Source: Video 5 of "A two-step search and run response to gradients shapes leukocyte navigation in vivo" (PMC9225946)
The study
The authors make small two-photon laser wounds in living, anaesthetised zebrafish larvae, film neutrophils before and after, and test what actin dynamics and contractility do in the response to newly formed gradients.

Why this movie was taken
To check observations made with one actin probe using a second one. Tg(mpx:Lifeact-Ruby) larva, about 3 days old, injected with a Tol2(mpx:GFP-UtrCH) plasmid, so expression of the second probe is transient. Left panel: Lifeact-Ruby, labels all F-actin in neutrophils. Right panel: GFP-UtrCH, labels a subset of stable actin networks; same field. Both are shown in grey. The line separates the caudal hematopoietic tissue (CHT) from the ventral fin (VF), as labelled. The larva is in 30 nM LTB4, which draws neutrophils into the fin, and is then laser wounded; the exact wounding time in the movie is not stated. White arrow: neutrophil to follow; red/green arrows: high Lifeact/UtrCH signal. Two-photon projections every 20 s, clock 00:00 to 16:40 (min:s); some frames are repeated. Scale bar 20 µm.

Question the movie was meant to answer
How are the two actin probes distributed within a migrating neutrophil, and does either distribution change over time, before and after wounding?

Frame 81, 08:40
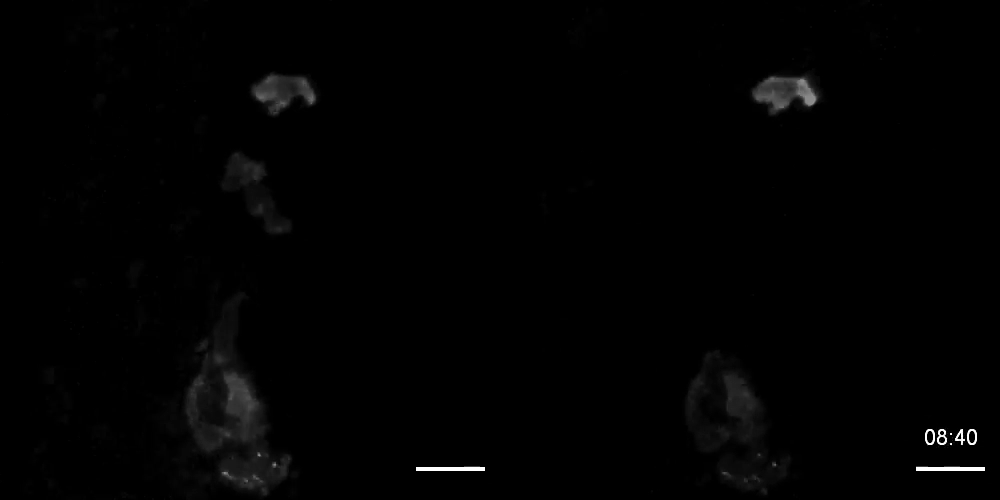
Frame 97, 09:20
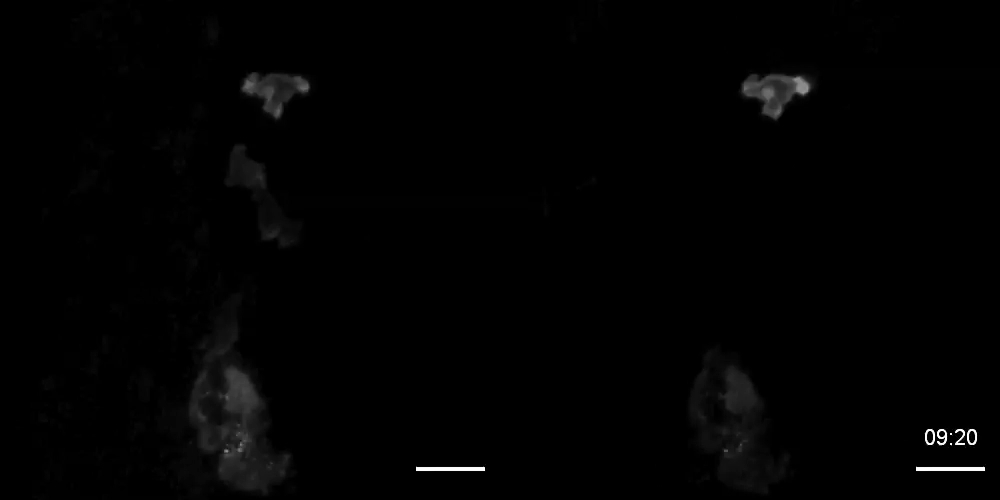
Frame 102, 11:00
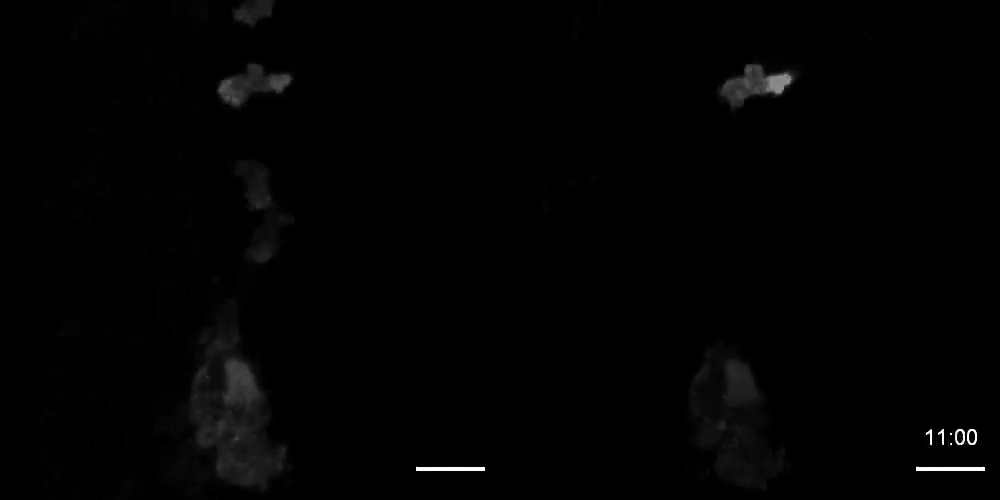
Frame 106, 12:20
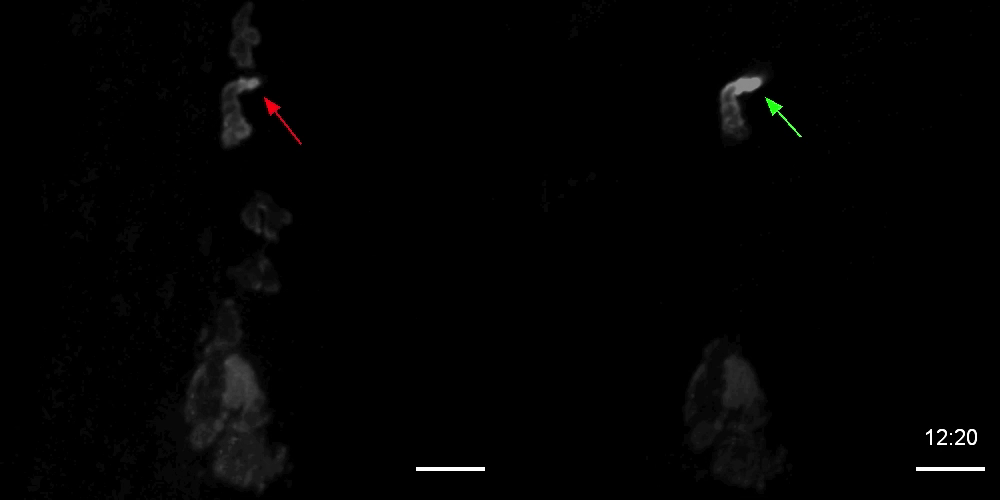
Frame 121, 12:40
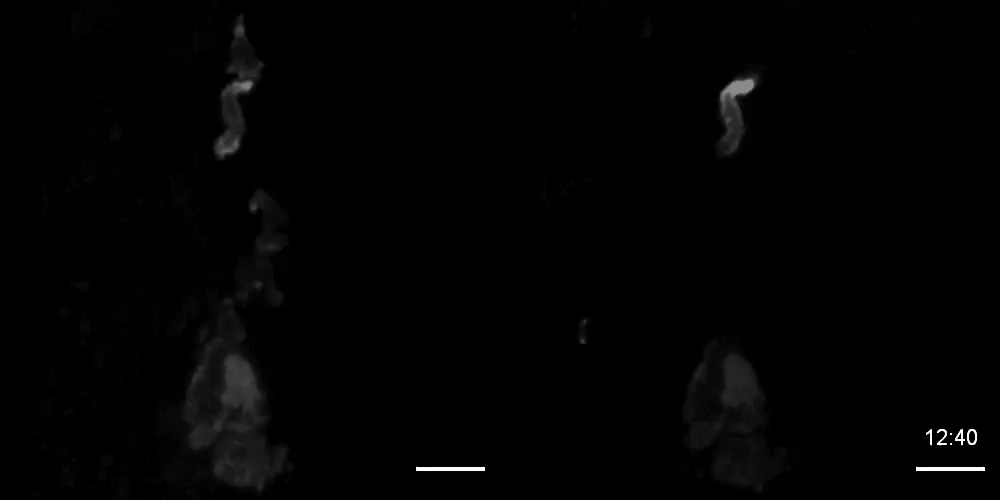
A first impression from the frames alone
The two actin pools uncouple after wounding: rear Lifeact is lost while rear UtrCH persists, and UtrCH re-concentrates over a minute before Lifeact returns. Seen: from 07:40 to 08:40 the rear loses about a third of its Lifeact and the front margin brightens (front arrow at 09:00), while UtrCH stays rear-biased. UtrCH is a dense rear block again by 10:20-10:40, but rear Lifeact begins to recover only about 11:40 and reaches its earlier level around 14:00-14:40. Known: polarised neutrophils normally keep dynamic actin at the front and a contractile actin cortex at the rear. Inference: a new gradient may first move total F-actin to the front, with the rear then rebuilt in two steps, a stable scaffold followed by bulk F-actin as the cell commits and contracts. If so, stable actin could act as a polarity memory while the dynamic pool reorients.

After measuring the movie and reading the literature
Display ceiling mimics a lasting actin tail
In the one double-labelled fish neutrophil shown, the tail loses both actin markers after a nearby laser wound and regains both, and the stable-actin marker's seeming persistence and early return are what its saturated display would produce.

A neutrophil crawling through the fin keeps a dense actin tail. The first reader proposed that after a laser wound the general actin label (Lifeact) leaves the tail, the stable-actin label (UtrCH) stays, and UtrCH then rebuilds the tail first. The movie contains one double-labelled cell, so everything here concerns 1 of 1 cell. Unsaturated traces, a volume marker, a probe swap and a set of unwounded turning cells are not available.

The Lifeact part is real. Wounding is at 7:00 by the paper's labels. Rear Lifeact relative to the cell falls from 1.33 at 7:40 to 0.89 at 10:00 and then returns. The one further cell I measured, in Video 4A, does the same.

UtrCH also leaves the tail: 1.64 to 1.20 over the same minutes, with its dense block shrinking from 319 to 87 pixels. Both probes step up together at 10:00-10:20, when a lobe folds into the tail. Lifeact therefore does not wait until 11:40 to begin recovering.

As displayed, some differences do favour the first reader. In the tail, UtrCH is lost later in 10 of 12 measurement variants, falls less in 11, and recovers more fully in 12; at the very tip it does not fall. However, 57-69% of rear UtrCH pixels are at the display ceiling. When I clipped the same fraction of rear Lifeact pixels, Lifeact too was lost late, fell little and recovered at once, more so than UtrCH in 12 of 12 variants, and stopped falling at the tip. A weaker clip had not been enough. Saturation thus suffices to produce the difference; it does not prove that no true lag exists.

The paper already states and plots the joint change: UtrCH follows a similar sequence to Lifeact, less tail accumulation while searching and more while running, in 15 cells, and suggests slower rearward flow, which I could not test. It also proposes contractility as polarity memory. Lifeact polarity swings with speed before wounding too, so the cycle is not specific to the wound. One pre-wound turn in this cell lowered rear UtrCH but not Lifeact, a reminder that the probes need not always match.

The closest outside work I opened shows utrophin probes excluded from pseudopods and rear myosin II restraining reorientation. What remains is a small unremarked offset in the published averages, in which UtrCH moves first. This movie does not support it; I give it 8%. Stable actin as a memory that stays behind is not supported.

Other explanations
1. True two-step tail rebuilding with stable actin as polarity memory: for, the displayed order and lower Lifeact within the UtrCH block at 10:20-11:20; against, UtrCH falls too, both restart together, and the order vanishes with equal clipping. n = 1. Likelihood 0.07.
2. Geometry: spreading to about 1800 px, a lobe folding in and unknown thickness shift the ratios of both probes. Contributor, 0.5; cannot be separated without a volume marker.
3. Probe kinetics: authors state that Lifeact binds too briefly and UtrCH too stably to show flow; could give a brighter, longer-lasting tip without a separate actin pool. Contributor, 0.4; no probe swap.
4. Lifeact bleaching: cell mean falls 58 to 47, which lowers raw values late; against it as cause, tail Lifeact rises again to its old raw level (78-81 at 14:00). 0.05.

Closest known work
PMC9225946 (source, opened): same cell and probes, joint loss and return in 15 cells; reads the probes as consistent. Left as new: only the unremarked timing offset in its Fig. S3B,C and the clipping explanation for this movie.
PMC5614560 (opened, passages): HL-60 cells; utrophin probe prefers cortical actin and is largely excluded from pseudopods; Lifeact also fails to enrich there. No two-probe timing at gradient onset in the passages read.
PMC8595366 (opened, passages): HL-60; rear myosin II makes the rear refractory, multi-step repolarisation, myosin relocalisation lags Cdc42. No UtrCH/Lifeact comparison in the passages read.
Yoo 2010: known only as cited in the source, not opened. PMC9351625 (commentary): not available.

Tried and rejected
Absolute intensities (scaling changes). Clip set on whole-cell pixels (too weak for the tail; plateau and 11:40 step remained), replaced by a clip matched to the rear. My earlier statement that loss half-times agree within 0.3 min holds for front/rear halves only; for the rear itself UtrCH is up to 1.5 min later, and I have corrected it. Fixed-threshold block areas (not corrected for Lifeact dimming). Bleaching as cause. Cross-correlation: that run returned nothing. Published curves not digitised. Video 8 not measured.

